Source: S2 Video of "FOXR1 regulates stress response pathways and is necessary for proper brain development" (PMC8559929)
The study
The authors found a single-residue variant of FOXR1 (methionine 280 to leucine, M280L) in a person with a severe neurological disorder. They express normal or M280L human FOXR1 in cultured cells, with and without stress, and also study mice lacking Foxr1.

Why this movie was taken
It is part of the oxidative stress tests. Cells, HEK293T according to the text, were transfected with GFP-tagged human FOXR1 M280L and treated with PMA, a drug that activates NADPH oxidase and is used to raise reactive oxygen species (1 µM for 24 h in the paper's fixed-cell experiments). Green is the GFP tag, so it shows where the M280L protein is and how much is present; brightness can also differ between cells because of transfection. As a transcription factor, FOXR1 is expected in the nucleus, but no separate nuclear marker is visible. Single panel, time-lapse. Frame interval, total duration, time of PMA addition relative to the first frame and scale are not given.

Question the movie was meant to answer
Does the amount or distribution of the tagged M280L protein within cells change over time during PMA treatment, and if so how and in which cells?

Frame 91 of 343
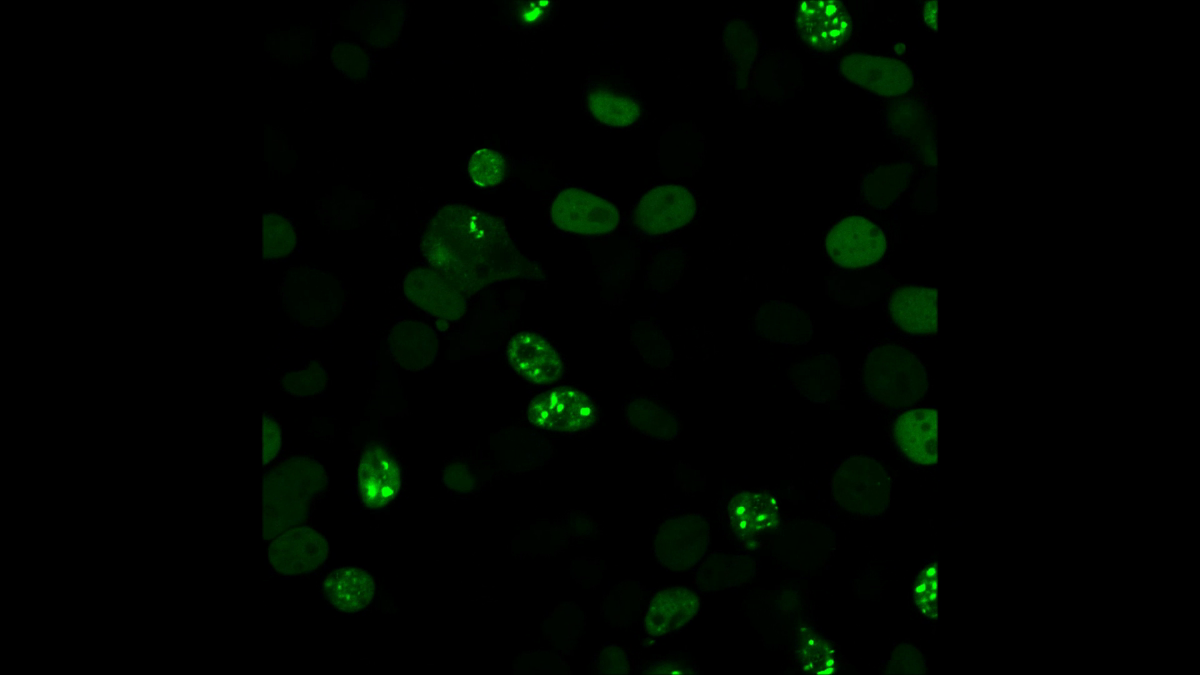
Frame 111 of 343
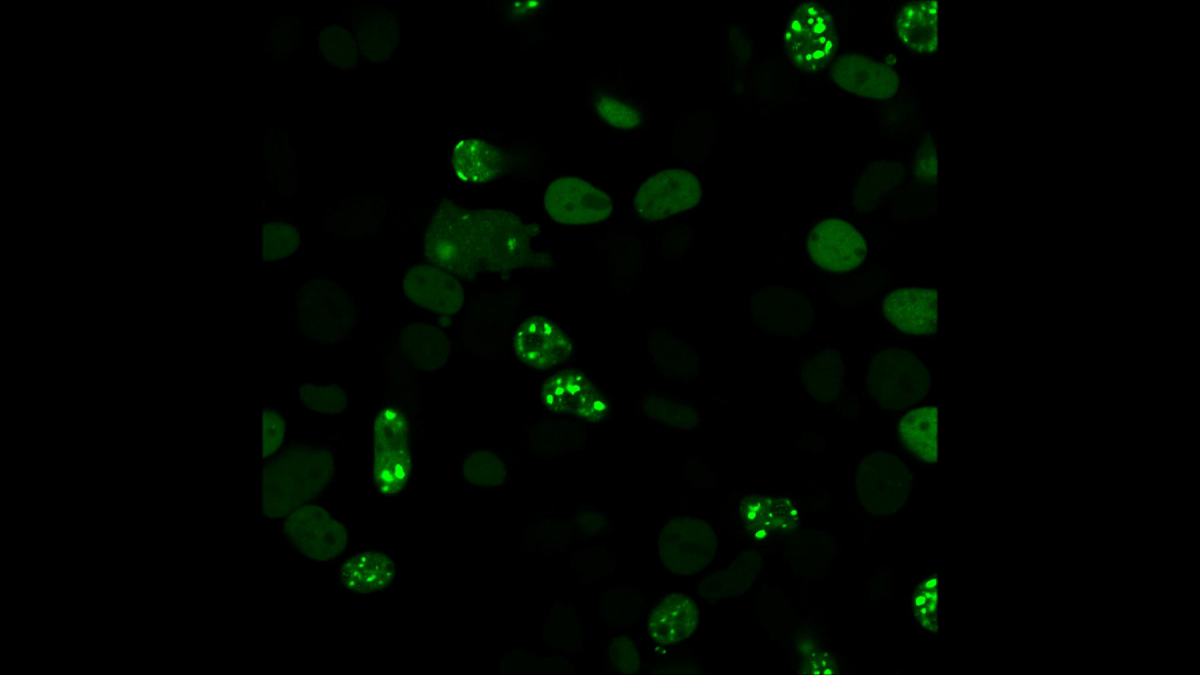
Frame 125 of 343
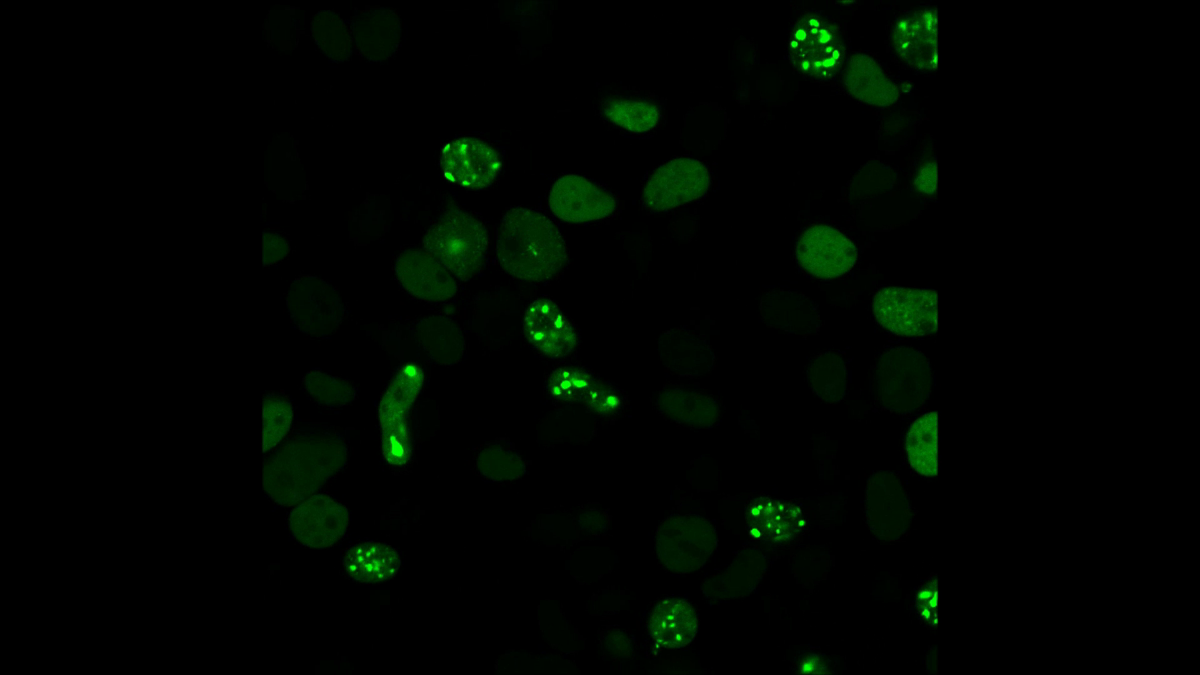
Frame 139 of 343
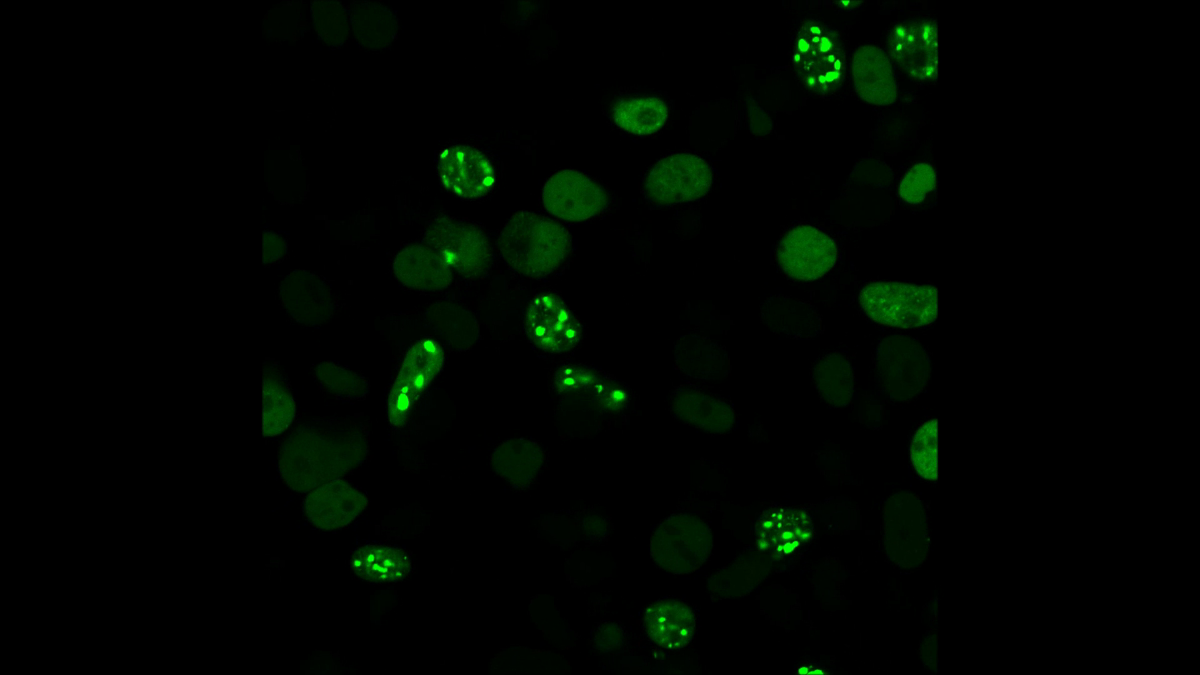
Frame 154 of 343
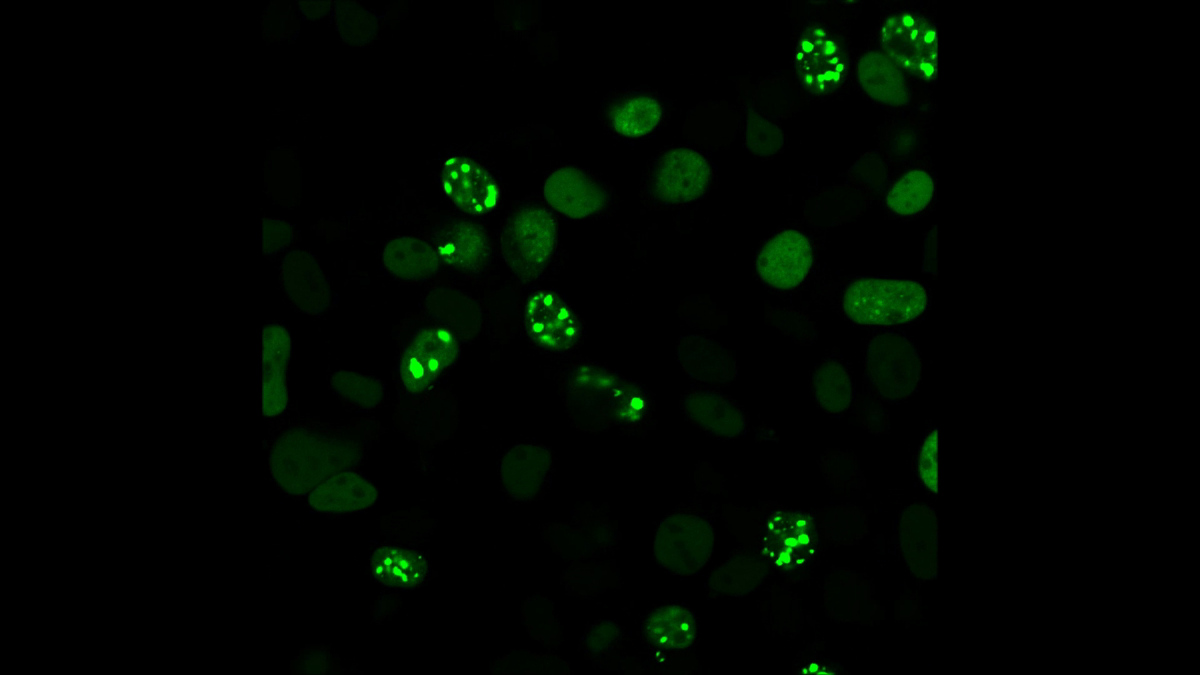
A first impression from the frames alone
Residual M280L gathers in two opposed patches, one per daughter, and one patch compacts beside the re-forming nucleus, as an aggresome at a spindle pole would. After the envelope opens, scattered foci fade while a diffuse patch builds on one side, and a smaller patch lies on the opposite side by frames 107-111. Each patch ends near the middle of one daughter (117-127). The left patch then tightens into a bright clump next to the refilling nuclear zone (137-154), while the right one fades. Misfolded protein is known to be carried by dynein to the centrosome. Two opposed patches followed by one juxtanuclear clump suggests, as a guess, that M280L clusters are carried to or held at spindle poles and then inherited unequally.

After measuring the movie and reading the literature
Protein clumps shared unequally in one cell division
In the one clump-bearing cell that we saw divide, clumps of a faulty nuclear protein outlasted the opening of the nucleus as two groups, and each daughter received one, with the brighter ending beside its new nucleus; what holds or moves them was not tested.

Whether these clumps sit at spindle poles cannot be tested here: the movie has no centrosome, tubulin or DNA marker and no drug test. What can be seen rests on one cell, the only clump-bearing cell observed to complete division (1 of 1).

Its nucleus opens between frames 62 and 66 and it cleaves around frame 119. Only 72 of the 343 frames are distinct. S3 is a crop of S2, and the clock in Fig 7C suggests about 3 minutes per image, so this takes about half an hour.

Nuclear clumps survive the opening as two groups. They stay 37-45 pixels apart until frame 105, then separate to 72 pixels as the cell divides, and one patch lies in each daughter. The left patch is 3.2-4.5 times stronger in this optical plane. It compacts beside the new left nucleus while the right one fades.

The first reader's account needs correcting. Both patches descend from existing foci, and both are present by frame 76. The left one does not build: its signal swings up to four-fold while a neighbour stays sharp, so movement through the focal plane probably contributes to its brightening and tightening.

The steady spacing and a faint dark band between the patches would suit spindle poles. But the band is weak away from the patch axis, and my angle test was biased by the patches. Before anaphase the right group crosses the later cleavage line. A small focus moves with it at anaphase. It ends within the footprint of the new right nucleus. I put passive partition at 45%, spindle poles at 30% and chromosome association at 15%.

Chromosomes stay possible because, in a second cell at the field edge without large foci, M280L marks threads and then a bar, at up to 2.4 times the haze. In S1, two hazy clump-bearing cells show no opposed patches, but neither was seen to divide. The daughter with less aggregate soon forms many puncta of its own.

The passages read and the figures showing M280L imaging (Figs 3, 6, 7 and S2) contain nothing on division. Persistence and unequal inheritance of aggregates in HEK293 cells were shown in 2006, where nuclear or scattered inclusions were not at centrosomes and both daughters could inherit multiple inclusions. Release and clearance of nuclear aggregates at mitosis was shown in 2025. What is left is one further example, with an open question about how the clumps are held.

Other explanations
Chromosome association, about 15%. For: in 1 of 1 second mitotic-looking S2 cell (upper right, cut by the field edge, no large foci) M280L marks thread-like and then bar-shaped structures at 1.7-2.4 times the haze, read as condensed chromosomes without a DNA marker. The right patch ends where the new nucleus forms. Against: two separate masses before anaphase, and no bar in the focal cell. The two cells therefore behave differently, and this is unexplained.

Focal movement and chance as the whole explanation, about 10%. For: four-fold swings and a soft edge in the left patch. Against: two objects are followed into two daughters. As a contributor it is very likely.

Classical aggresome built by inward transport: not supported. No inward particle movement is resolved at about 3 min, and the clumps pre-exist.

Noise, splice, field drift: rejected, neighbour position and sharpness are steady. Repeated frames exist but do not create the pattern, since only distinct images were measured.

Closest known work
Nearest: PMC1750924 (opened), HEK293 and O23 cells with polyglutamine huntingtin. Same: an aggregate persists through mitosis, is inherited unequally and is juxtanuclear. Different: theirs is a cytoplasmic aggresome at one spindle pole, shown with markers, passed to one daughter only. Their nuclear or scattered inclusions were not at gamma-tubulin; cells with multiple inclusions divided very late, and both daughters could inherit inclusions. That last result weighs against pole capture of nuclear inclusions and makes 'both daughters inherit' less new.

PMC12143881 (opened): ER-reporter aggregates in the nucleus are released at envelope breakdown and cleared by telophase/early G1. Same: release and loss, as in the right patch. Different: ER protein; the left clump here persists.

Abstracts only: PMC5156526, transcription factors on mitotic chromosomes; PMC12155601, a normal nuclear protein at spindle poles.

Left as new: only the case, FOXR1 M280L nuclear aggregates going to both daughters with no obvious mitotic delay, in one cell.

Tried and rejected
Steady growth of the left patch: not found, large swings. Plate test by strip angle and off-axis flanks: weak and biased. Whole-cell haze mask: leaks or misses parts at f66-f81 and f100, so totals and early centroids were not relied on. Threshold of the new left nucleus: merges with the clump, so its side was judged by eye. S3 as replicate: a crop of S2. Protection of the daughter with the smaller patch: rejected, it forms many puncta of its own by f167-205.

